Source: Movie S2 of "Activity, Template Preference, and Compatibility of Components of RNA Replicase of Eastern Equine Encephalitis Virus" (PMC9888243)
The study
The authors build a plasmid-based system for eastern equine encephalitis virus (EEEV) in which the viral replicase proteins and the template RNA they copy are supplied separately, and test how parts from different alphaviruses work together.

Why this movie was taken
It is part of a test of template RNAs as infection sensors. Human HEK293T cells were transfected with HSPolI-FZsG-EEEV, a plasmid from which the cell's RNA polymerase I makes an EEEV template RNA; no replicase plasmid was added. The template carries ZsGreen (green) under the viral subgenomic promoter, so green is meant to report viral RNA synthesis on it. About a day after transfection the cells were infected with Semliki Forest virus (SFV), another alphavirus, at MOI 10. Left: ZsGreen fluorescence. Right: transmitted-light view, for judging cell damage (cytopathic effect). Images every 30 min; printed clock 0 to 24 h, probably counted from infection. Scale bars 200 µm.

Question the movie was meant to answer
Does ZsGreen signal change in these cells after SFV infection, and does the appearance of the cell layer change?

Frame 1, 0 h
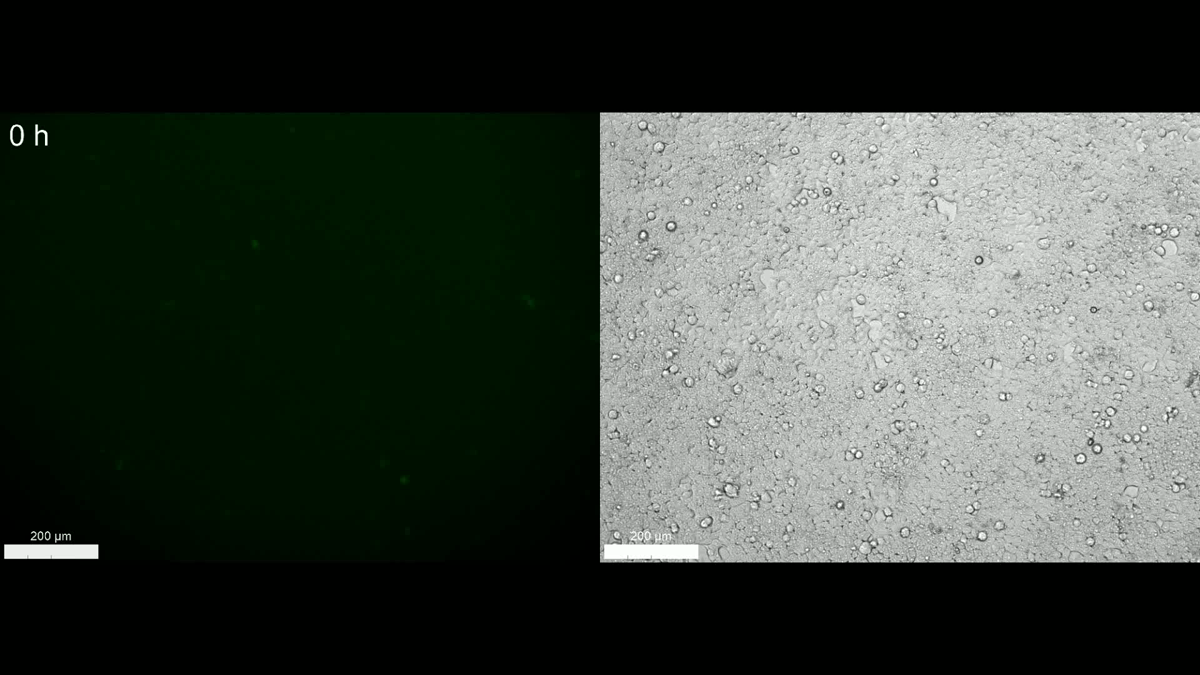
These HEK293T cells carry one half of a viral copying system. RNA polymerase I in their nucleoli should be transcribing the plasmid into an EEEV template RNA, but the cells were given no replicase to copy it. ZsGreen lies behind the subgenomic promoter, so it should be made efficiently only if a replicase copies the template into a minus strand and then transcribes subgenomic mRNA from it. Incoming SFV can supply that enzyme: its genome is translated directly into nsP1 to nsP4, which in alphaviruses assemble into membrane-bound replication complexes. SFV replicase copies the template of another encephalitis alphavirus, VEEV, in human cells (PMC7498090); the experiment asks whether it also accepts an EEEV template in trans, making the cell report its own infection, and what the infection does to the cell layer.

At 0 h the reporter is essentially off. Only a few scattered cells show faint ZsGreen-channel signal above a dim background, probably leaky expression or autofluorescence. The darkness does not show that template is absent, since uncopied template is expected to be silent. The cells form an almost continuous, flattened sheet with a few small bare gaps, and the scattered round, refractile cells are probably mitotic, loosely attached or dying, so there is no widespread cytopathic effect yet. The sheet needs caution: the same transmitted-light recording accompanies the study's movie of CHIKV-infected cells carrying a CHIKV template, so it may not show SFV-infected cells, and the ZsGreen cells cannot be assumed to lie in it.

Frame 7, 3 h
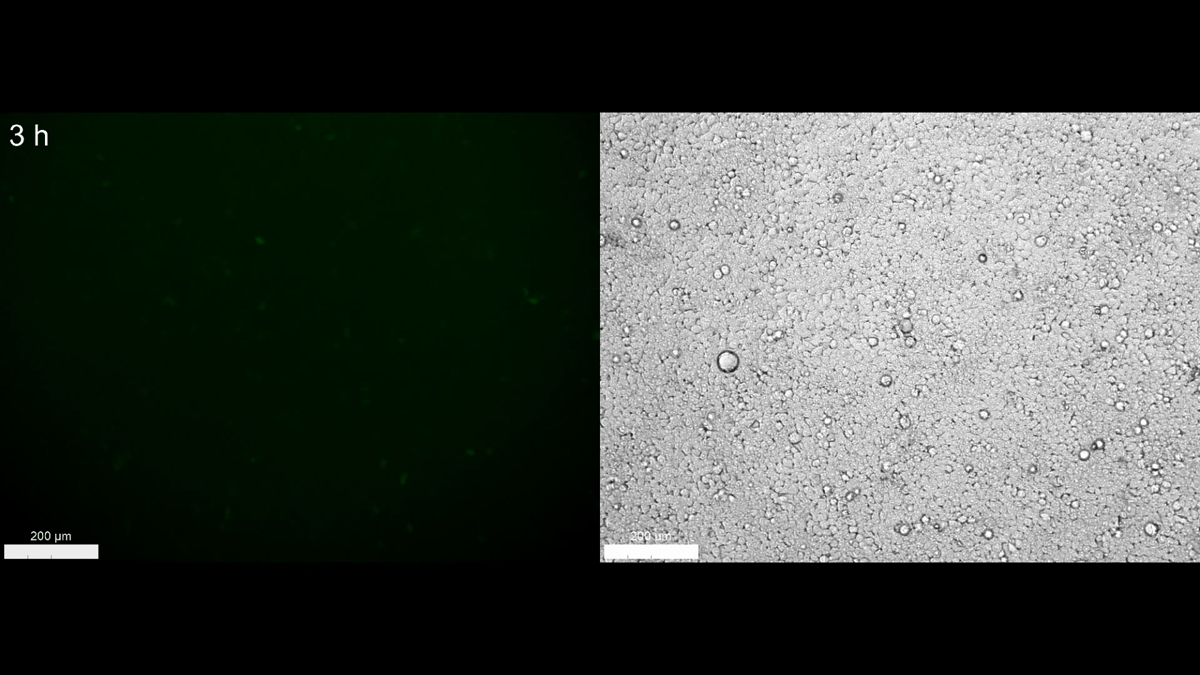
The reporter has barely responded in the first 3 h. ZsGreen remains confined to a few scattered faint cells, mostly those already visible at 0 h, and the handful newly discernible could partly reflect a dimmer background. This is compatible with a lag. SFV must enter, translate its nsPs and build replication complexes before any template is copied, and ZsGreen must then accumulate and mature. The frames cannot yet show whether SFV replicase accepts the EEEV template.

The cell layer is closing up rather than breaking down: the bare gaps fill over about the first 2 h, and the cells become a tighter cobblestone of more domed bodies. This is probably recovery from the handling at infection, though focus or an early viral effect could contribute to the doming. One cell rounds up by 2.5 h and is a pair by 3 h, probably a division. One giant flat cell, perhaps polyploid, rounds into a sphere of about 45 µm between 1.5 and 2 h and stays round, entering mitosis or dying. Widespread cytopathic effect is still absent.

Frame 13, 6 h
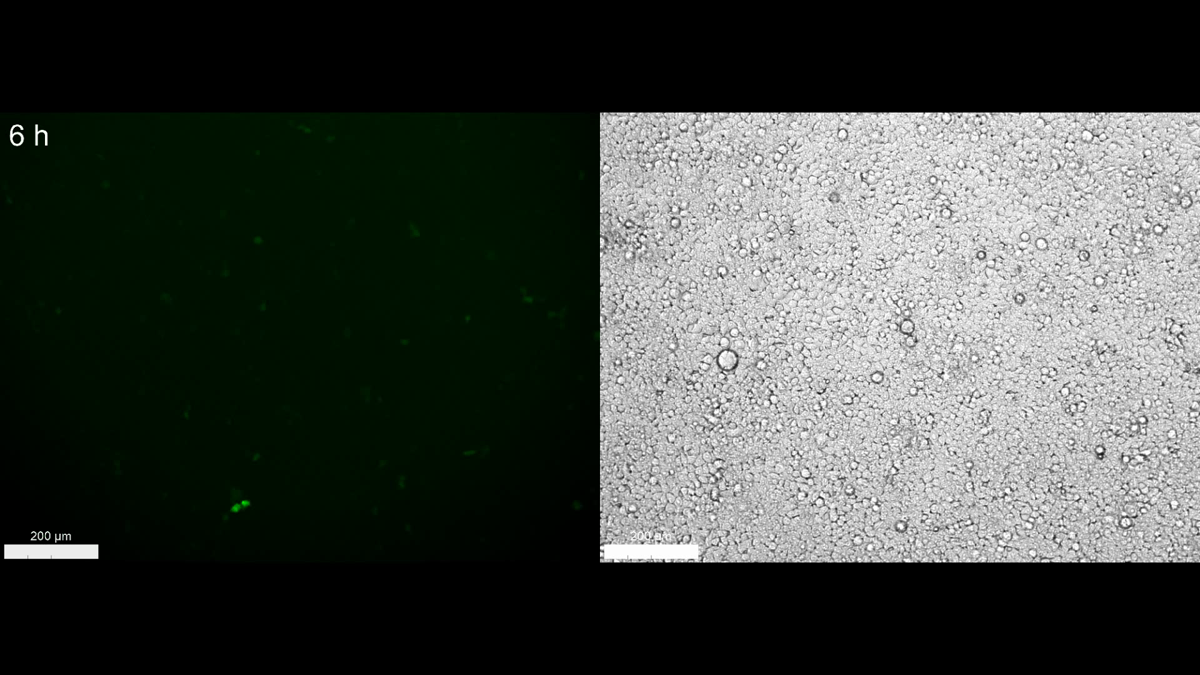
The first strong ZsGreen response appears, in just two touching cells. The pair is barely discernible at 3 h, faint by 4 h, and climbs steeply from 5 h to become the brightest in the field at 6 h. Such a late, accelerating rise is what template amplification by newly made SFV replicase would produce, and slow leak from uncopied RNA would not easily explain it. Still, two cells, perhaps sisters sharing one plasmid dose, cannot establish this. A few other cells become faintly visible, but most stay dark. At MOI 10 nearly every cell should receive virus, so virus entry is probably not the limit; template supply, inefficient use of EEEV RNA by SFV replicase, or simply time may be.

The layer remains confluent, but more cells stand out as rounded and refractile by 5.5 to 6 h, possibly early cytopathic effect or crowding. The giant sphere has stayed round for about 4 h without dividing, making ordinary mitosis less likely than arrest or death.

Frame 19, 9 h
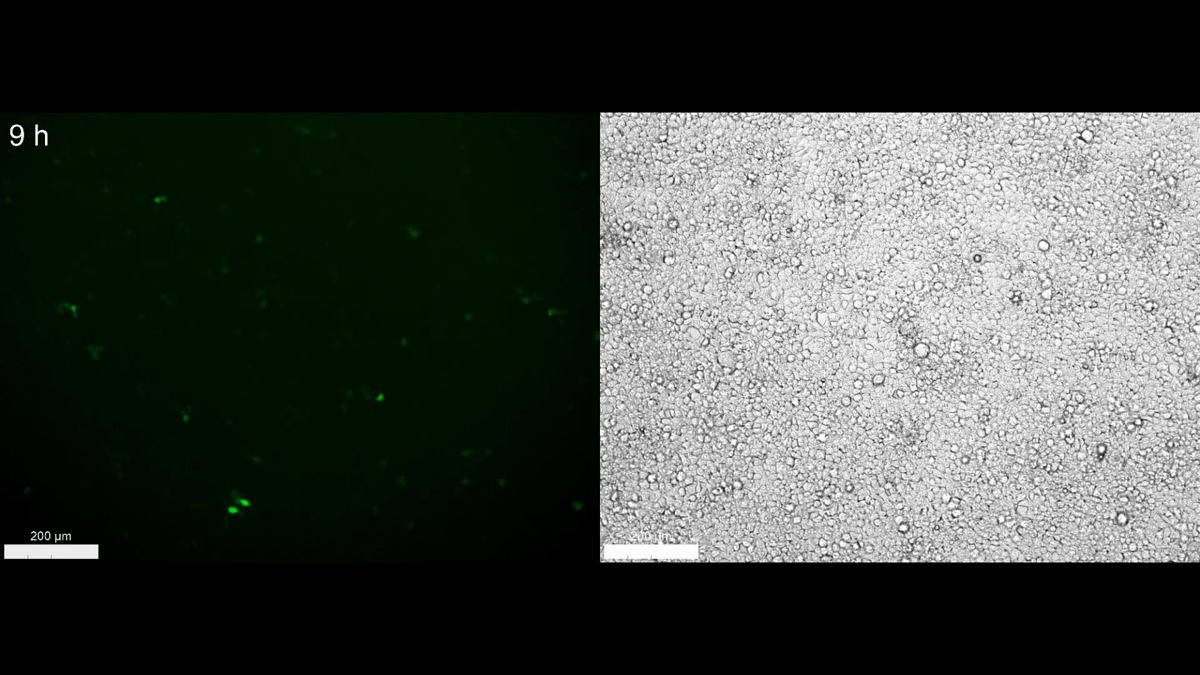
The ZsGreen response now spreads to separate cells. The original pair stays brightest, its two cells drawing slightly apart, while new cells light up far from it: one faintly at 7.5 h, others by 8 h, and a dimmer one by 9 h. This scattered, staggered onset weakens the idea that the pair was an isolated oddity. It fits SFV replicase beginning to copy template independently in each cell, at a time probably set by template dose and replicase build-up. The responders remain a tiny minority, and without an uninfected comparison here, slow leak is not excluded.

The giant sphere appears to die. Its refractile rim fades from 7.5 h, leaving a pale ghost by 8 h, as expected when a membrane ruptures and cytoplasm leaks out. A smaller round cell turns ragged at 7 h and pales likewise. Infection need not be the cause. The surrounding sheet stays confluent, with no clear further increase in rounded cells, so the rounding at 6 h now looks more like crowding than early cytopathic effect.

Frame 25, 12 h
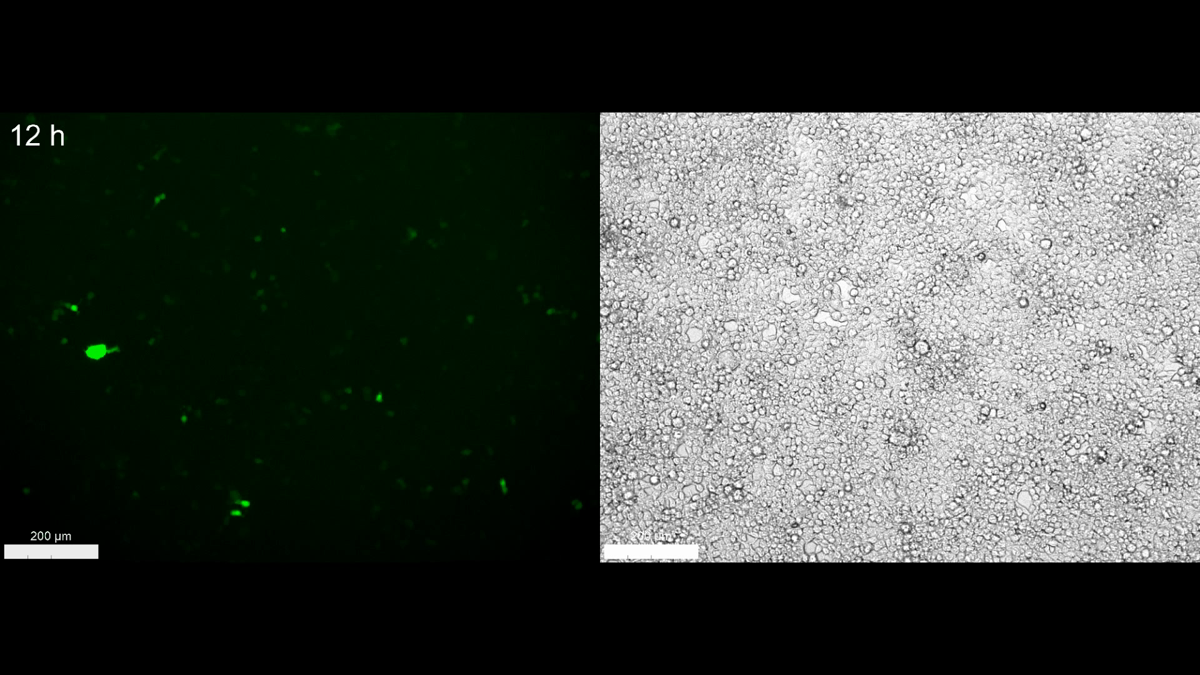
One cell now makes ZsGreen at a rate that fits runaway template copying. This large cell, about 45 µm long, was the dim latecomer at 9 h; its total signal climbs steeply with every half hour and passes that of the original pair by 10.5 h. The pair now sits near the top of the display range, so whether its output has levelled off cannot be judged. The large cell's neighbours stay dim, so the burst depends on that cell's own state, probably a rich template supply meeting abundant SFV replicase. It also rounds up by 10 h, then turns angular and extends a process 25 to 30 µm long by 12 h. SFV infection induces such extensions in other cells (PMC11796390), but uninfected ZsGreen-expressing HEK293T cells in the study's companion movies also extend processes. Faintly discernible cells roughly double in number, and one distant cell brightens from 11 h, yet strong responders remain very few.

The recorded sheet begins to come apart: small gaps open between cells from about 10.5 h and widen by 12 h, with pale smooth patches nearby. This may be the first cytopathic effect, although contraction of a crowded sheet could also tear it. Most of the layer still holds.

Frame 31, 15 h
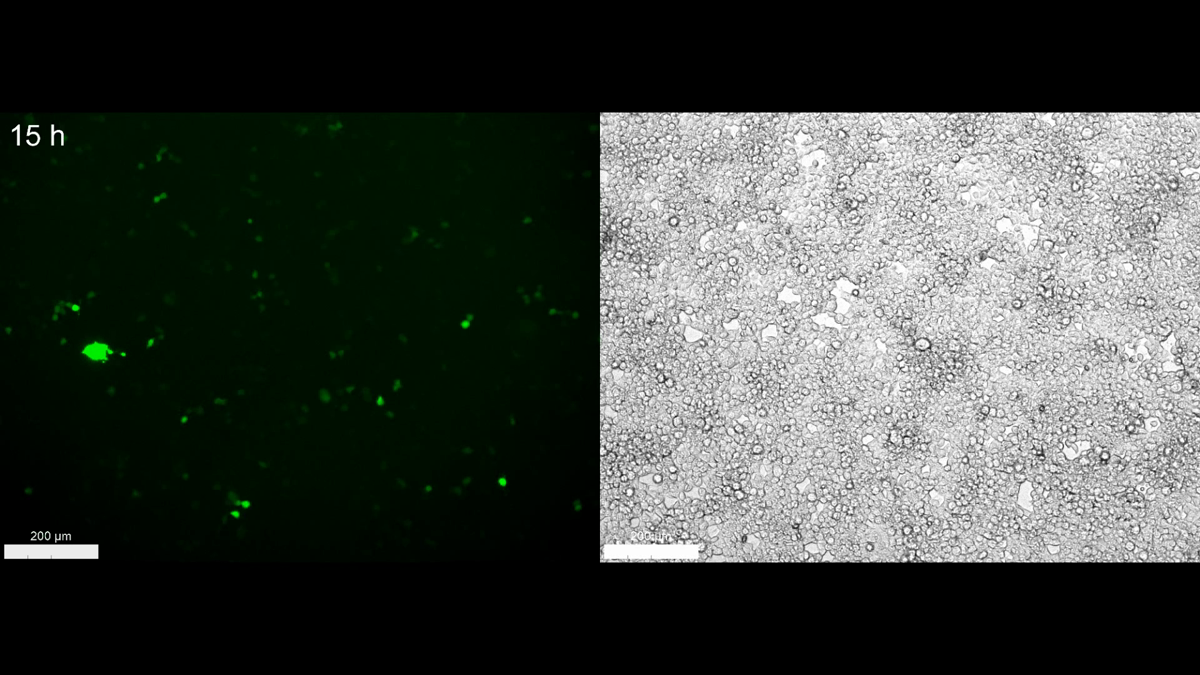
The recorded cell sheet is now losing its cohesion. The gaps present at 12 h widen steadily, and new ones open across the field, including where there was unbroken sheet. Cells retract from one another and gather into dense clumps, but few detach, so this looks more like contraction and weakened adhesion than mass lysis. Virus-free HEK293T sheets in the study's companion movies stay continuous throughout, so cytopathic effect is more likely than overcrowding. Alphaviruses shut off host gene expression in vertebrate cells (PMC4926186), which would deprive cells of proteins they need. The same recording accompanies a CHIKV infection, however, so the damage cannot safely be assigned to SFV, nor compared cell by cell with the reporter.

Template copying probably keeps starting in individual cells, as clear responders outside the brightest cell rise from about 9 to 16. A barely visible cell brightens from about 13.5 h into a clear responder, and the distant one brightens while rounding up. The brightest cell's process thins from 13 h to a stub and a separate bright spot, suggesting retraction or fragmentation, while its outline turns jagged by 15 h. It retains ZsGreen, so it has probably not ruptured.

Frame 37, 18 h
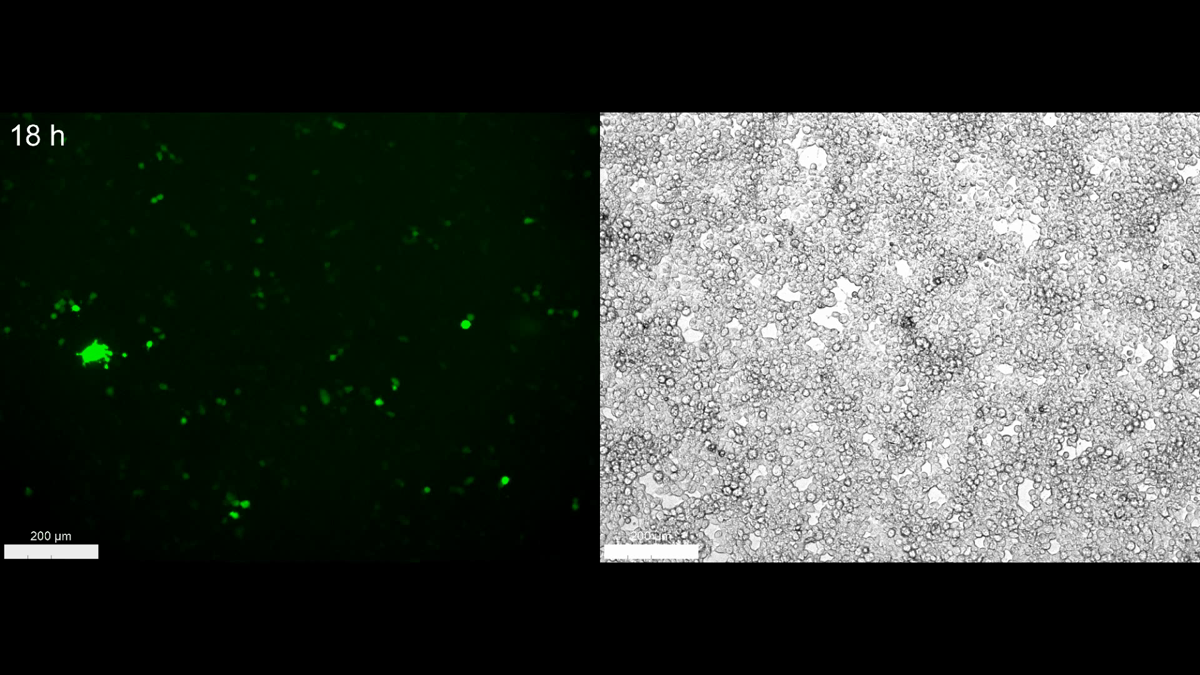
The recorded layer is moving from tearing apart to cell-by-cell rounding. The large gaps grow only modestly, but new small ones open and many more cells stand out as separate, refractile spheres by 18 h, suggesting that cells are losing their grip on neighbours and substrate. This strengthens the case for a viral cytopathic effect, whichever virus this sheet carries. Some cells probably die: a large round cell disappears around 16 to 16.5 h, and beside it a compact dark clump condenses, probably shrunken cells or remnants. Most of the layer nevertheless stays attached.

The reporter is still recruiting cells. Clear responders outside the brightest cell nearly double from about 16 to 30, mostly by strengthening of cells that had been faint, and discernible cells rise from about 40 to 53. Only about a dozen are very bright. At MOI 10 infection should begin in most cells together, so this long stagger probably reflects how much template each cell holds, or how poorly SFV replicase uses it. The distant responder becomes rounder and brighter, and a dim cell near the brightest one strengthens. The brightest cell breaks into blunt lobes and spikes, probably blebbing or uneven retraction. It keeps its ZsGreen, so its membrane probably still holds, while the separate bright spot persists as a likely shed fragment.

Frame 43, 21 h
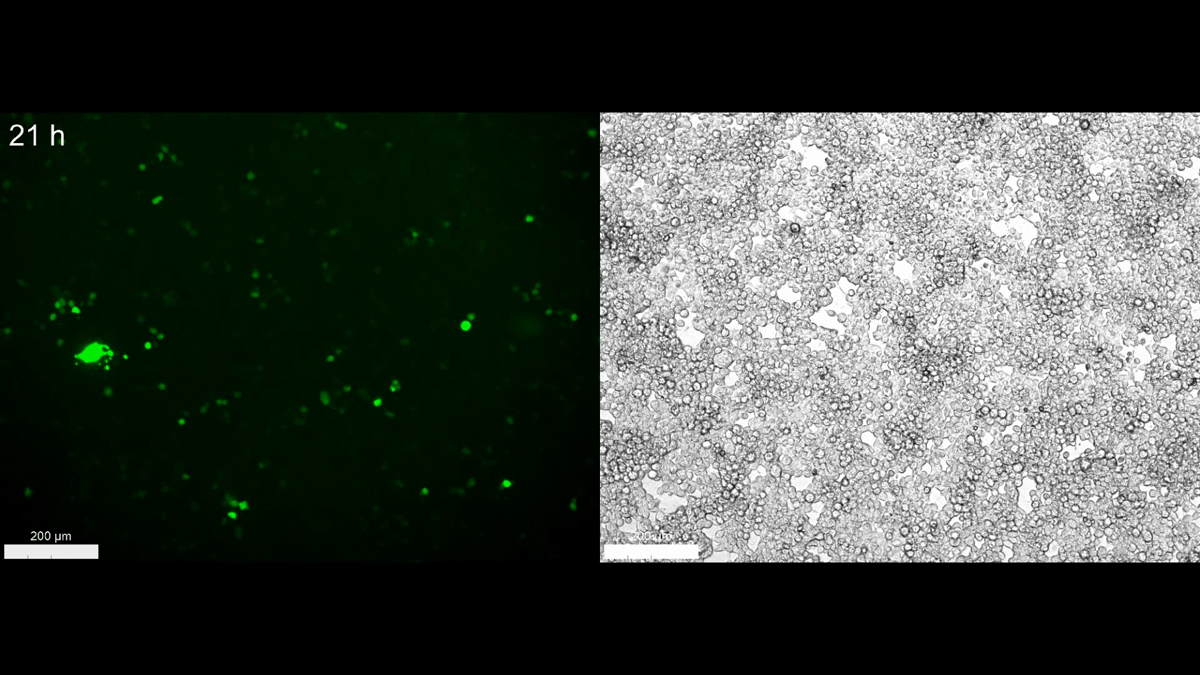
The most productive reporter cell is drawing in and shedding or beading its edges. Its blunt lobes and spikes shorten into a smoother, tapered body, leaving a fringe of small round ZsGreen-filled beads beside it. Retracting processes often bead as they thin, and dying cells bleb, so either could be happening. The beads hold ZsGreen, which suggests membrane still encloses them, and the main body stays bright rather than emptying. This favours contraction or an early stage of death over rupture.

Few further cells become discernible, but several already faint cells go on brightening, so clear responders rise from about 30 to 40. Existing strong ones mostly hold their signal and a few become rounder. New starts may be running out while copying or ZsGreen maturation continues in cells already begun; exhausted template, host shutoff or poor replicase-template compatibility could each explain that.

The recorded layer changes slowly, with small new gaps and more distinct spheres while the large gaps hold. One irregular dark cell compacts into a sphere from 19 to 21 h. The dark clump from 18 h loosens, so it may have been piled cells rather than condensed remnants.

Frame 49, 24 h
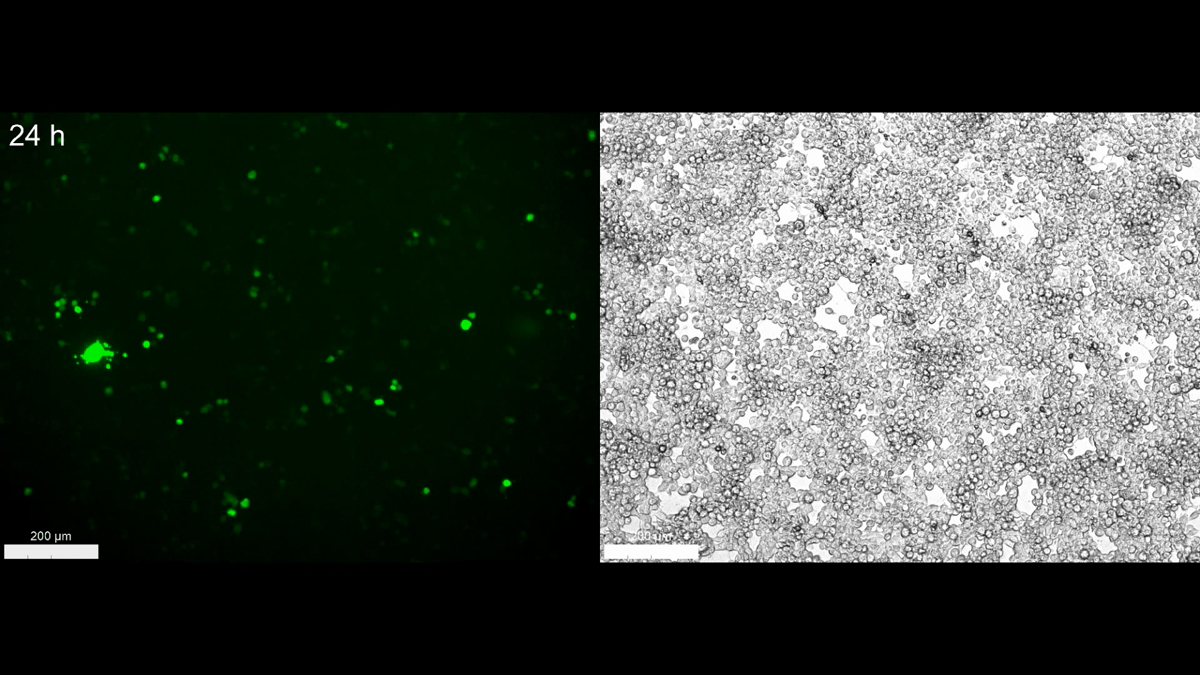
Cell death is becoming visible in the recorded layer, beyond contraction and rounding. Small, dark, compact bodies, a few of them already present at 21 h, become more common, several where new gaps open in previously continuous sheet, and some clusters persist to 24 h. They are probably shrunken, condensed cells, as in apoptosis, which SFV triggers in other vertebrate cells (PMC2194287). Some disappear within an hour or so, so they may be loose remnants. The older large gaps change little, and most cells remain attached.

The brightest ZsGreen cell pulls its tapered body into a more compact mass with a stubby extension. Its beads persist and it stays bright, so contraction or slow death still fits better than rupture. Clear responders hold at about 40, while a handful of cells that were already visible strengthen further, some becoming small and round.

Over 24 h, ZsGreen rises clearly in only a few dozen cells while the recorded sheet is damaged widely. With EEEV's own replicase and no virus, the same template lights about 200 cells per field in the study's companion movie, on a separately scaled display. That favours inefficient use of the template after SFV infection over scarce plasmid delivery, but without an uninfected template-only control, infection dependence remains unproven here.

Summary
RNA polymerase I in these HEK293T cells should make an EEEV template RNA that stays nearly silent until a replicase copies it and transcribes ZsGreen mRNA from its subgenomic promoter. Incoming SFV could supply that replicase by translating its genome into nsP1 to nsP4. At 0 h the cells are almost dark. Two touching cells brighten steeply from 5 to 6 h, and scattered cells follow from 7.5 h. One large cell outshines the pair from 10.5 h. Clear responders elsewhere in the field rise from about 9 at 12 h to 30 at 18 h and 40 at 21 h, then hold. The recorded sheet closes its bare gaps by 3 h, opens new ones from about 10.5 h, rounds up widely by 18 h and accumulates small condensed bodies late, with most cells still attached at 24 h. This fits viral cytopathic effect, probably with some cell death. However, the same sheet recording accompanies the study's CHIKV-infection movie, so it may not show SFV-infected cells.

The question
ZsGreen does change: it is almost absent at 0 h, strong in one pair at 6 h, and clear in about 10, 30 and 40 cells at 12, 18 and 24 h, still a small minority. The delayed, steep rises fit SFV replicase copying EEEV template inefficiently; with EEEV's own replicase the same template lights about 200 cells per field in a companion movie, although its clock and display may differ. CHIKV-template cells infected with SINV stay dark as their sheet is damaged, so damage alone need not produce signal. Slow leak from the EEEV template is still untested, because there are no uninfected template-only cells.

The recorded layer also changes clearly, from continuous at 6 h to small gaps at 12 h and widespread gaps and rounding at 18 and 24 h, while virus-free sheets in the companion movies stay closed. That supports an infection effect. Yet the sheet is shared with the CHIKV movie, the ZsGreen cells here do not move with the cells beneath them, and the 45 µm bright cell has no counterpart in it. The movie therefore answers the reporter question but cannot by itself show what SFV does to this layer, or whether bright cells are the damaged ones.

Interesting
1. Reporter output differs enormously between cells: one large cell far outshines its neighbours from 10.5 h. Template dose, perhaps raised by polyploidy or cell fusion, could set whether copying takes off. The difference is clear, its cause a guess. A co-transfected constitutive marker, a nuclear stain and single-cell RNA FISH for template and SFV RNA would test it.

2. Responders are strongly staggered: most become clear between 12 and 21 h, although MOI 10 should infect most cells early. Template dose, poor initiation by a foreign replicase, or uneven SFV growth could set the delay. I am fairly sure of the stagger, but the brightest cells reach the display limit, so their plateaus cannot be read. SFV carrying a second reporter, with unsaturated imaging, would separate infection time from template-copying time.

3. The brightest cell extends a process by 12 h, becomes lobed by 18 h and keeps ZsGreen-filled beads at 24 h. This could be retraction beading, apoptotic blebbing or virus-induced remodelling. The shapes are clear, the mechanism uncertain. Membrane and actin labels, a caspase reporter with an inhibitor, and uninfected ZsGreen-expressing cells would separate these.

